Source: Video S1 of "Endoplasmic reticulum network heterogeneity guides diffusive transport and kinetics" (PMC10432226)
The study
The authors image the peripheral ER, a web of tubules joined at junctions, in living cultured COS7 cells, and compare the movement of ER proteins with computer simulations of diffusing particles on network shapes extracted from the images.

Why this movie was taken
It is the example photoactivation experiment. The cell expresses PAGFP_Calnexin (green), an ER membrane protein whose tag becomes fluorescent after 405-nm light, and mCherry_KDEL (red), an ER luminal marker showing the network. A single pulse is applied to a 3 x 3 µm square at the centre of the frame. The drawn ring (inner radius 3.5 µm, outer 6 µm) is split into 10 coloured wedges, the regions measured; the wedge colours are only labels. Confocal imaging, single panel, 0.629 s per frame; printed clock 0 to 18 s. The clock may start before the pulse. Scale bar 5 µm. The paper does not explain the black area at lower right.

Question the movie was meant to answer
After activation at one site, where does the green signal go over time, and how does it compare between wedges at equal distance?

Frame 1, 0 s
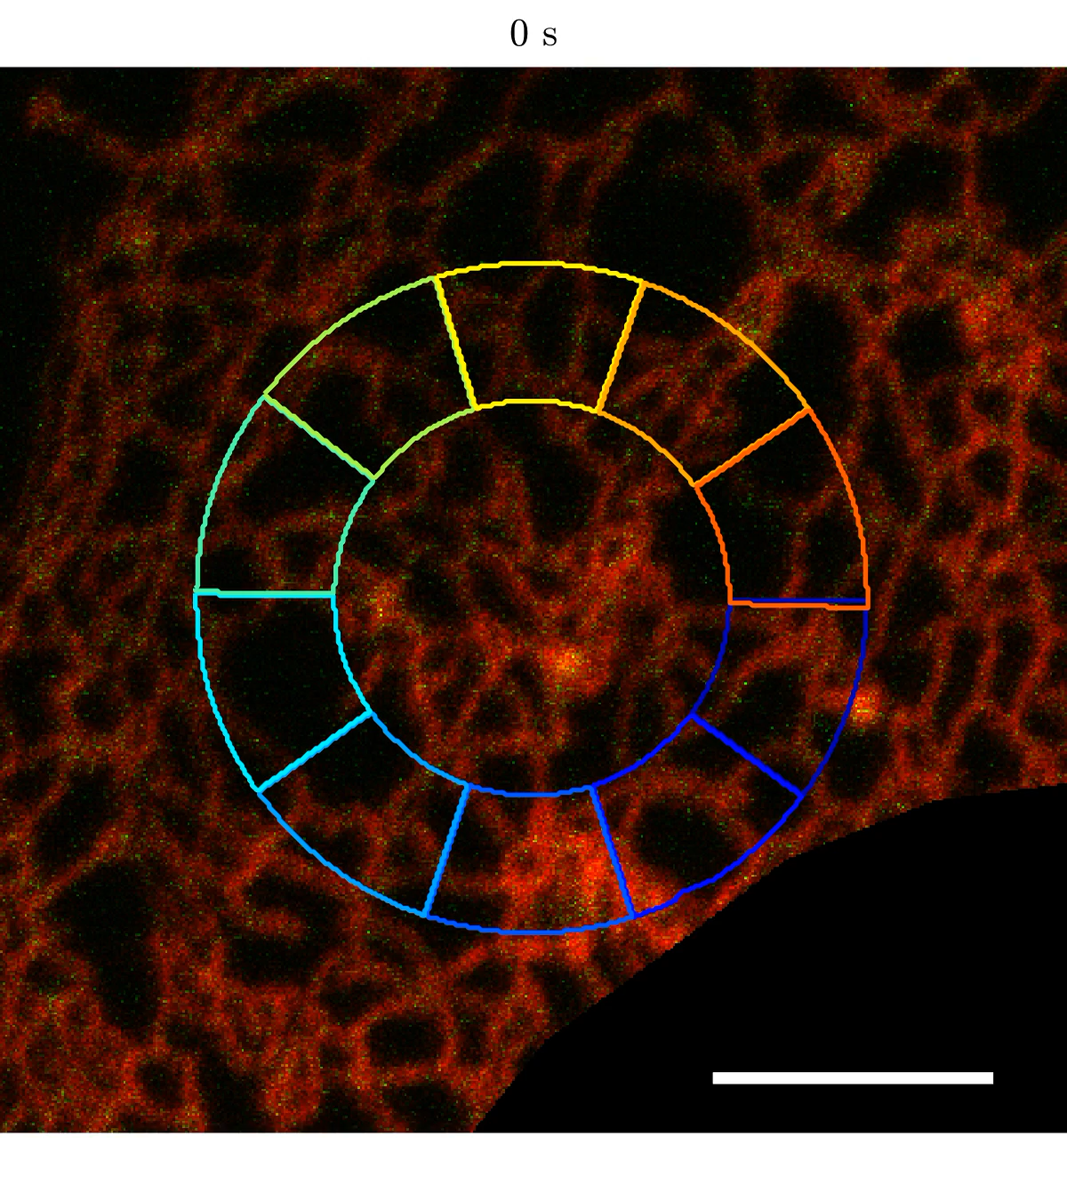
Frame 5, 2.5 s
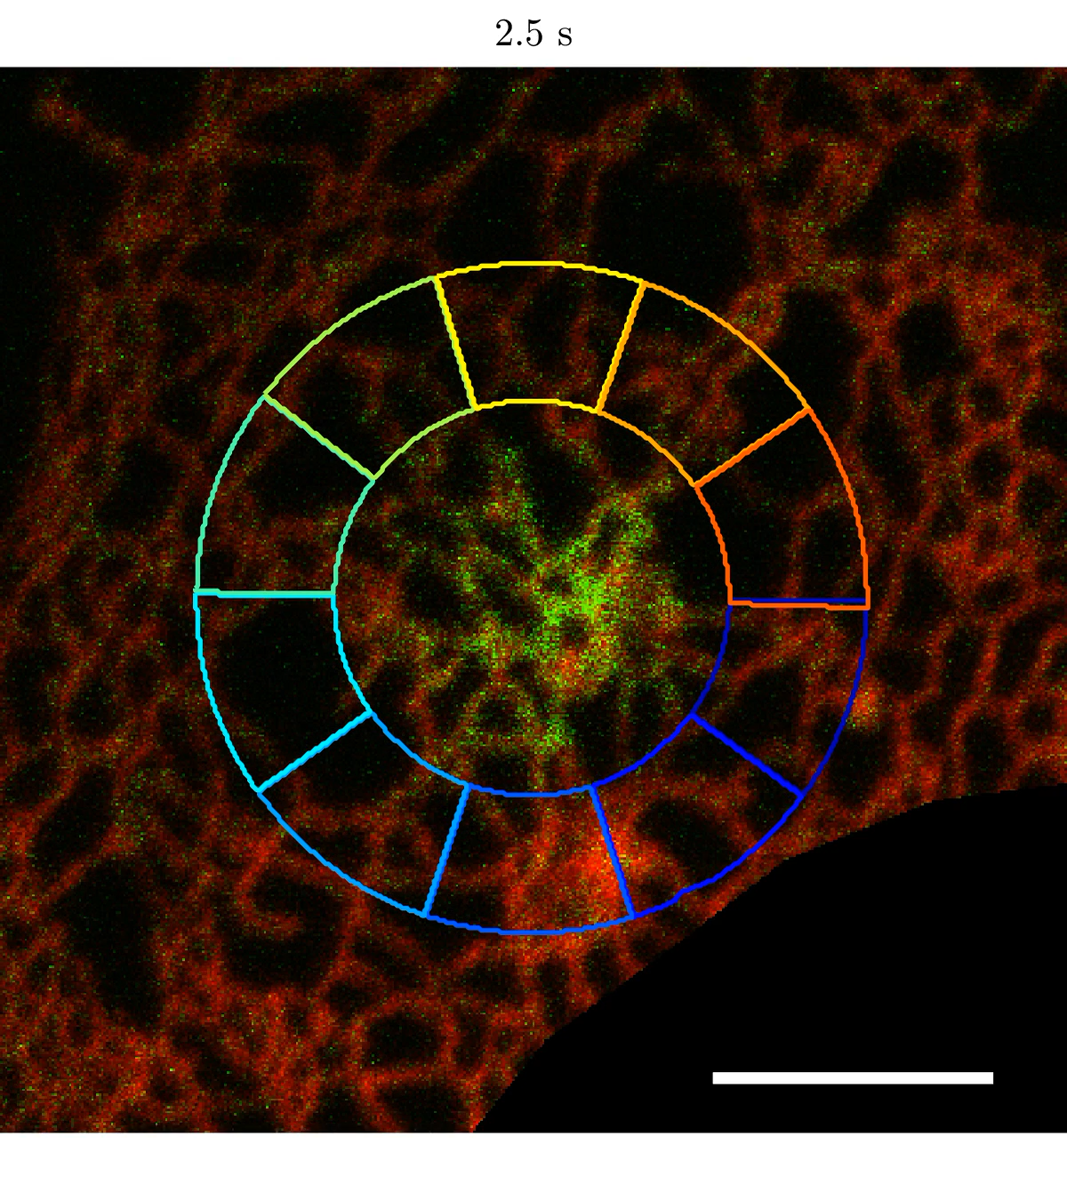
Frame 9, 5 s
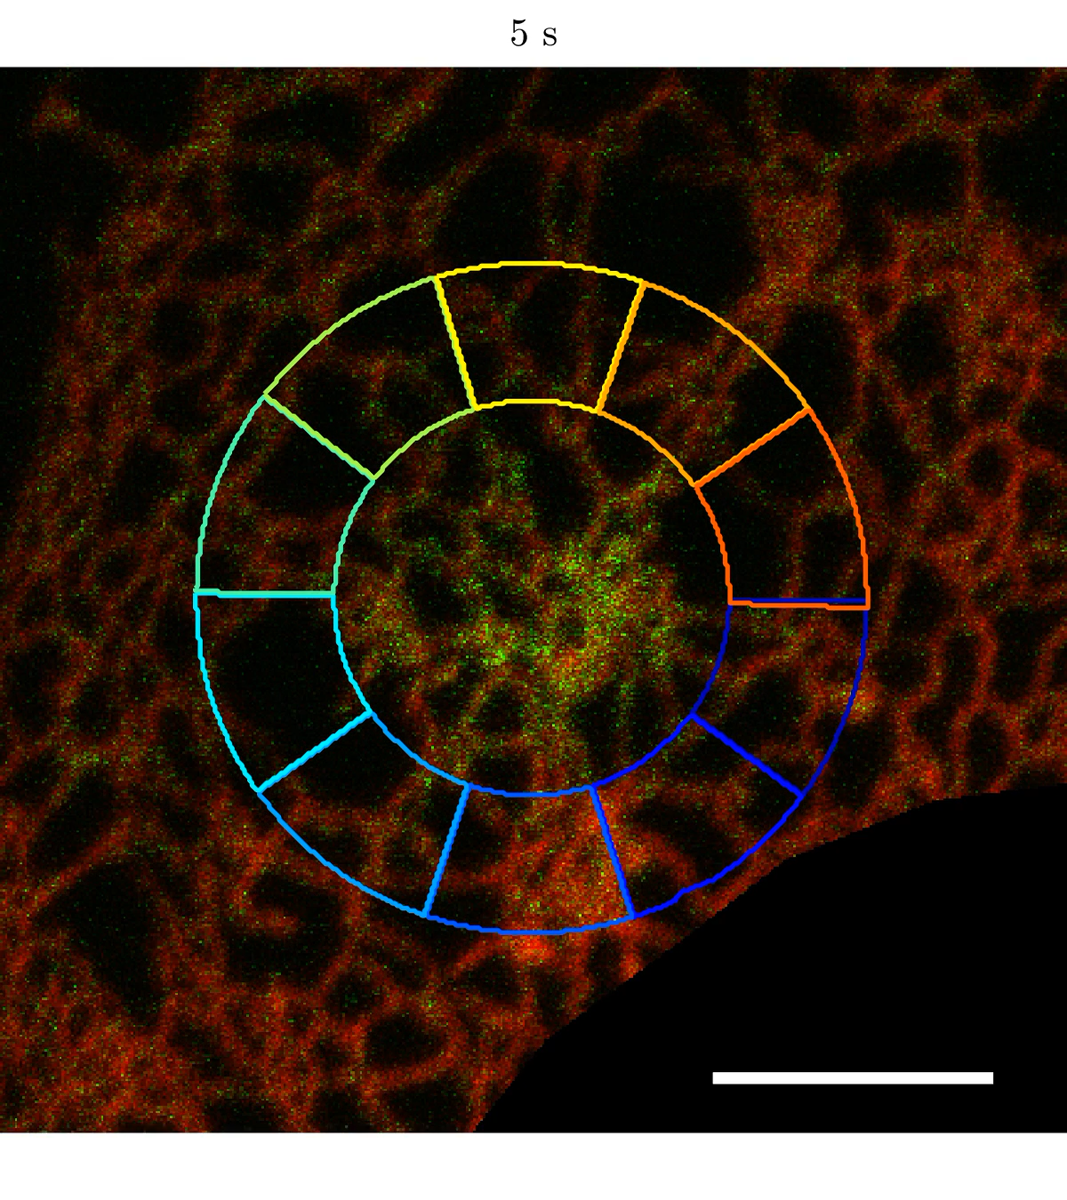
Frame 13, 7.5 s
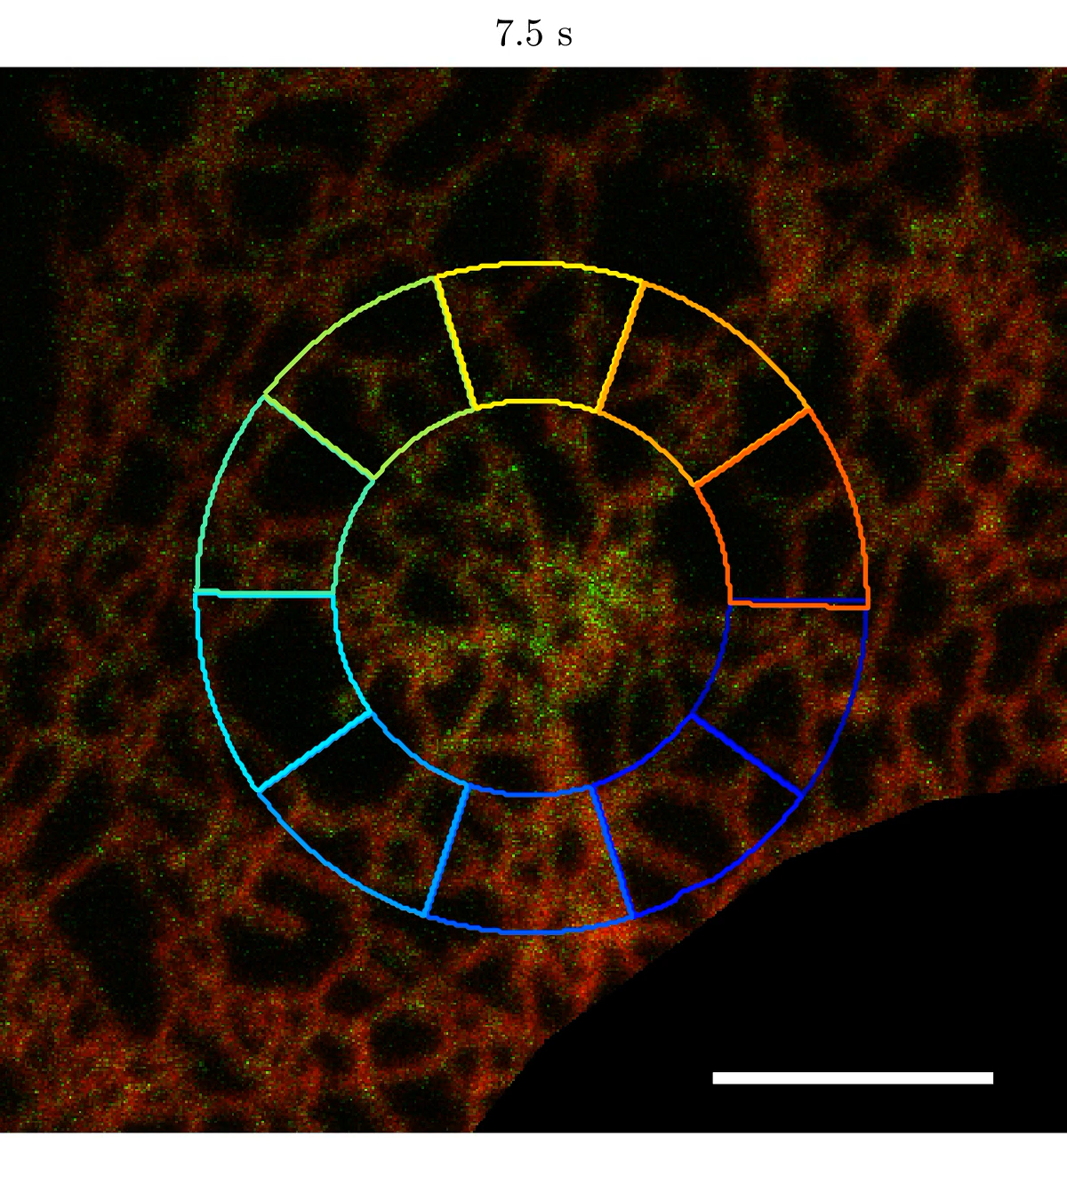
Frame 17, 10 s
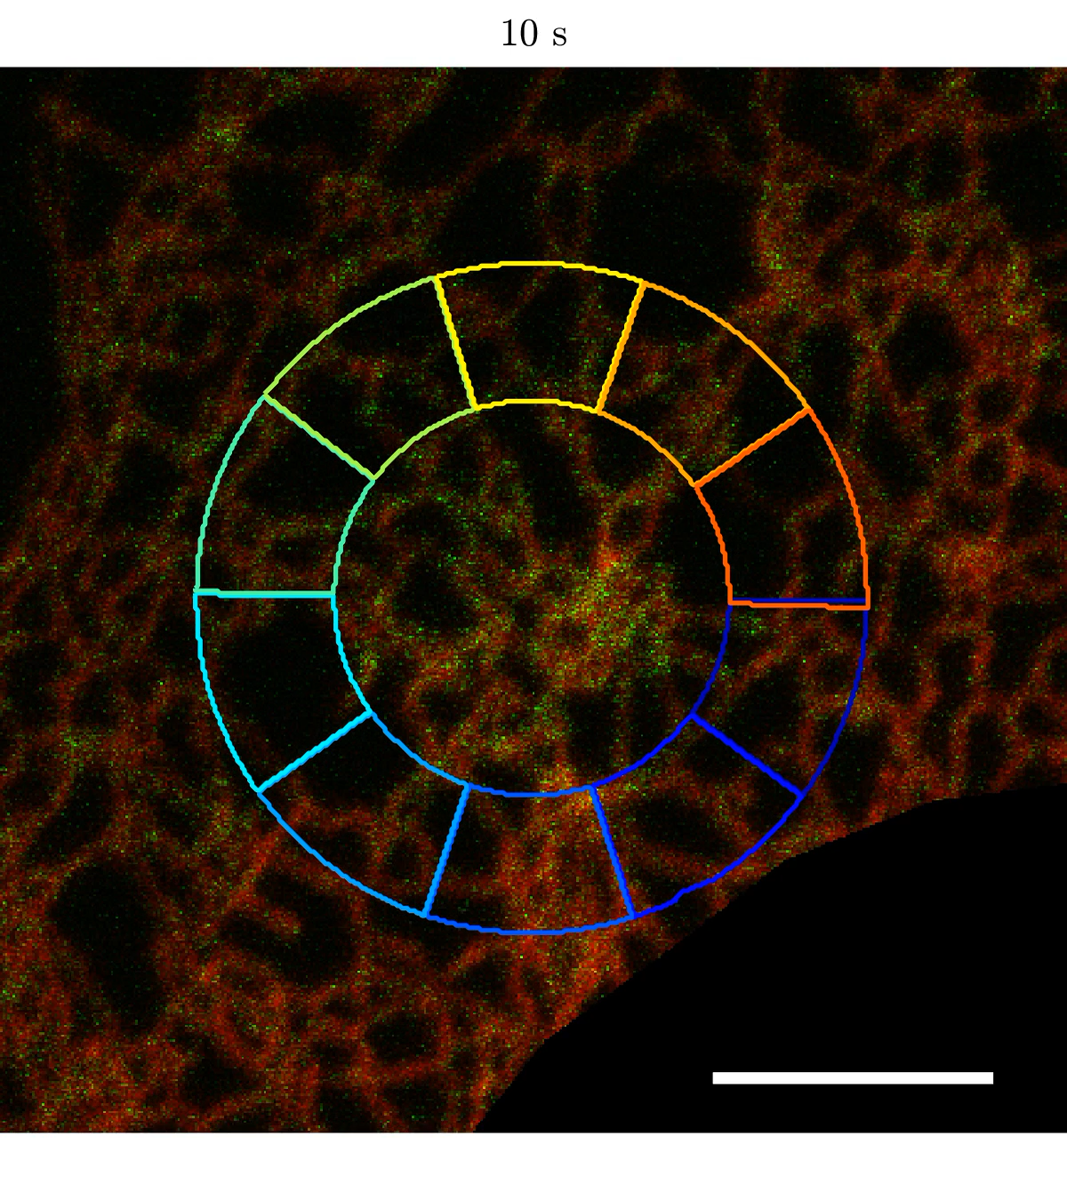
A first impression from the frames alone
A dense ER patch opens into a mesh and recloses about twice in 18 s, with holes in new places. Frames and notes: mCherry_KDEL is almost continuous at first, shows slit-like gaps from about 3 s and clearer holes near 7 s, is largely continuous by 8-10 s, holds small rounded gaps at 11-13 s and is mostly closed afterwards. The second holes lie elsewhere in the patch. Established: ER sheets can carry transient nanoholes, and dense tubule matrices can look like sheets. Inference: the patch is probably a mobile tubule matrix or a fenestrating sheet near a tipping point between states. A membrane protein crossing it would then meet an obstacle pattern that changes as fast as it diffuses, which a simulation on one extracted network does not include.

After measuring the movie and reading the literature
A dense ER patch loosens and keeps shifting
In one cell, a crowded patch of the ER that looks almost solid at first develops deep gaps twice within 14 seconds, but it never becomes fully solid in between and one gap at its edge stays open to the end.

The evidence is one patch in one cell, so nothing here says how common the behaviour is. No z stack, sheet marker or tubule marker exists, so the identity and cause of the structure are untested.

The ER is mostly a web of tubules, but one bright patch near the masked corner looks almost solid at first. The gaps that appear in it are real. Two halves of the pixels give the same pattern (r at least 0.955 in 30 of 30 frames), and a flat or time-averaged patch with measured noise cannot make such deep gaps. Drift is about 40 nm or less. The patch changes faster than its surroundings: at 2.5 s its pattern correlation is below 156 of 156 overlapping control regions and, with sideways shifts allowed, below 26 of 26.

The reader's sequence holds only in the core. There, gap depth rises in frames 10-13, falls in 14-17, rises in 18-23 with a dip at 21, and is lower in 24-30. By contrast variation, only the first rise stands out. The patch is never free of gaps, including frames 1-4, and a right-hand gap is present in 13 of 13 frames from 18 to 30. So it does not reclose as a whole, and two rises do not make a cycle. Some dips may be strands passing above or below a gap. The focus check excludes only a clear whole-field blur, and gap area shares some variation with control sharpness.

The best explanation is a dense, mobile tubule matrix, possibly with fenestrated sheet. That is inference. No tipping point is shown.

The transport claim is not supported. The source paper simulated networks from every frame and carried particles from frame to frame; agreement over nine cells was R2 0.68 and 0.64, against 0.60 for the first frame alone. Free diffusion at the fitted rate should cross 1.5 um in about 0.4 s, faster than the pattern changes, though I did not measure diffusion in the patch.

The paper calls this wedge dense and well connected and plots its jagged green signal. It names dense matrices and small sheets as extraction problems and filters outlier wedges, but does not describe this patch's gaps. Published STED work in the same cell line already shows transient holes and clustered tubules in areas that look like sheets by confocal. What remains is one more example, at lower resolution, of known behaviour.

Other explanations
1. Sheet with opening and closing fenestrations: about 15%. For: near-continuous look at the start; dynamic holes in COS-7 sheets are published. Against: most measured gaps are 0.1-0.4 um2, larger than the roughly 100-nm nanoholes seen by STED. Not excluded.
2. Local vertical motion or out-of-focus strands crossing gaps as the main cause: about 18%, and probably a contributor in frames 14-17. For: the broad shallow gap in frame 16; early brightness loss larger than in 26 of 26 controls. Against whole-field defocus: sharpness in 3 control areas shows no consistent change between frames 11-13 and 14-17 (+0.009, -0.009, +0.003) . Limit of that test: a sigma 2 px blur would change the metric by only 0.009-0.012, about the frame scatter of 0.006-0.010; a sigma 4 px blur (0.03-0.04) would have been seen. Hole-area fraction had detrended correlations of -0.54, -0.38 and 0.06 with the three controls (CV: -0.14, -0.25, 0.03), so a shared component in area fraction cannot be dismissed. No axial data.
3. Noise, bleaching, saturation or compression: about 2%; surrogates fail. Green is not an independent check: displayed red and green share high-pass noise (r 0.34-0.45) and correlate at 0.81 in frame 1.

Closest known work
Nearest opened: PMC6314542 (Schroeder 2019). Same: live COS-7, luminal KDEL; areas that look like sheets by confocal contain holes or clustered tubules; about half of 24 tracked nanoholes (1 cell) appeared and/or disappeared; a continuum from sheets to matrices is proposed. Differs: STED at about 50 nm, smaller holes, sub-second imaging. Left as new: only that one confocal patch shows two periods of larger gaps over seconds.
PMC6528812 (Nixon-Abell 2016): not in the open collection, so known only through PMC6314542, which credits it with dense, highly dynamic tubule matrices that look like sheets by conventional microscopy.
PMC11935122 (opened, passages only): live STED; counts sheets, tubes and gaps; ER restructures in seconds. Differs: whole-field statistics.
PMC10432226: the source, opened.
PMC8355327, PMC11643642: search openings only.

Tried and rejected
My first reading was that the second episode was simply one persistent gap. The core ROI away from the line went against this: core gap depth does rise twice and is low in frames 24-30, so I narrowed it to 'the whole patch does not reclose'. The first ROI counted the patch's left edge as gaps, which also affects the left-hand positions quoted from it; an interior ROI was used for depth. Automatic tracking of the central gap ended at frame 17 while the right-hand gap ran back continuously to frame 14, partly overlapping it in time; whether they are one moving gap or two is unresolved. An earlier claim that patch brightness shows a net loss with no recovery was cut back: relative to one control area it fell from 2.02 to 1.33, but by the end 2 of 26 controls lost more. Green as an independent test was rejected (channel mixing).

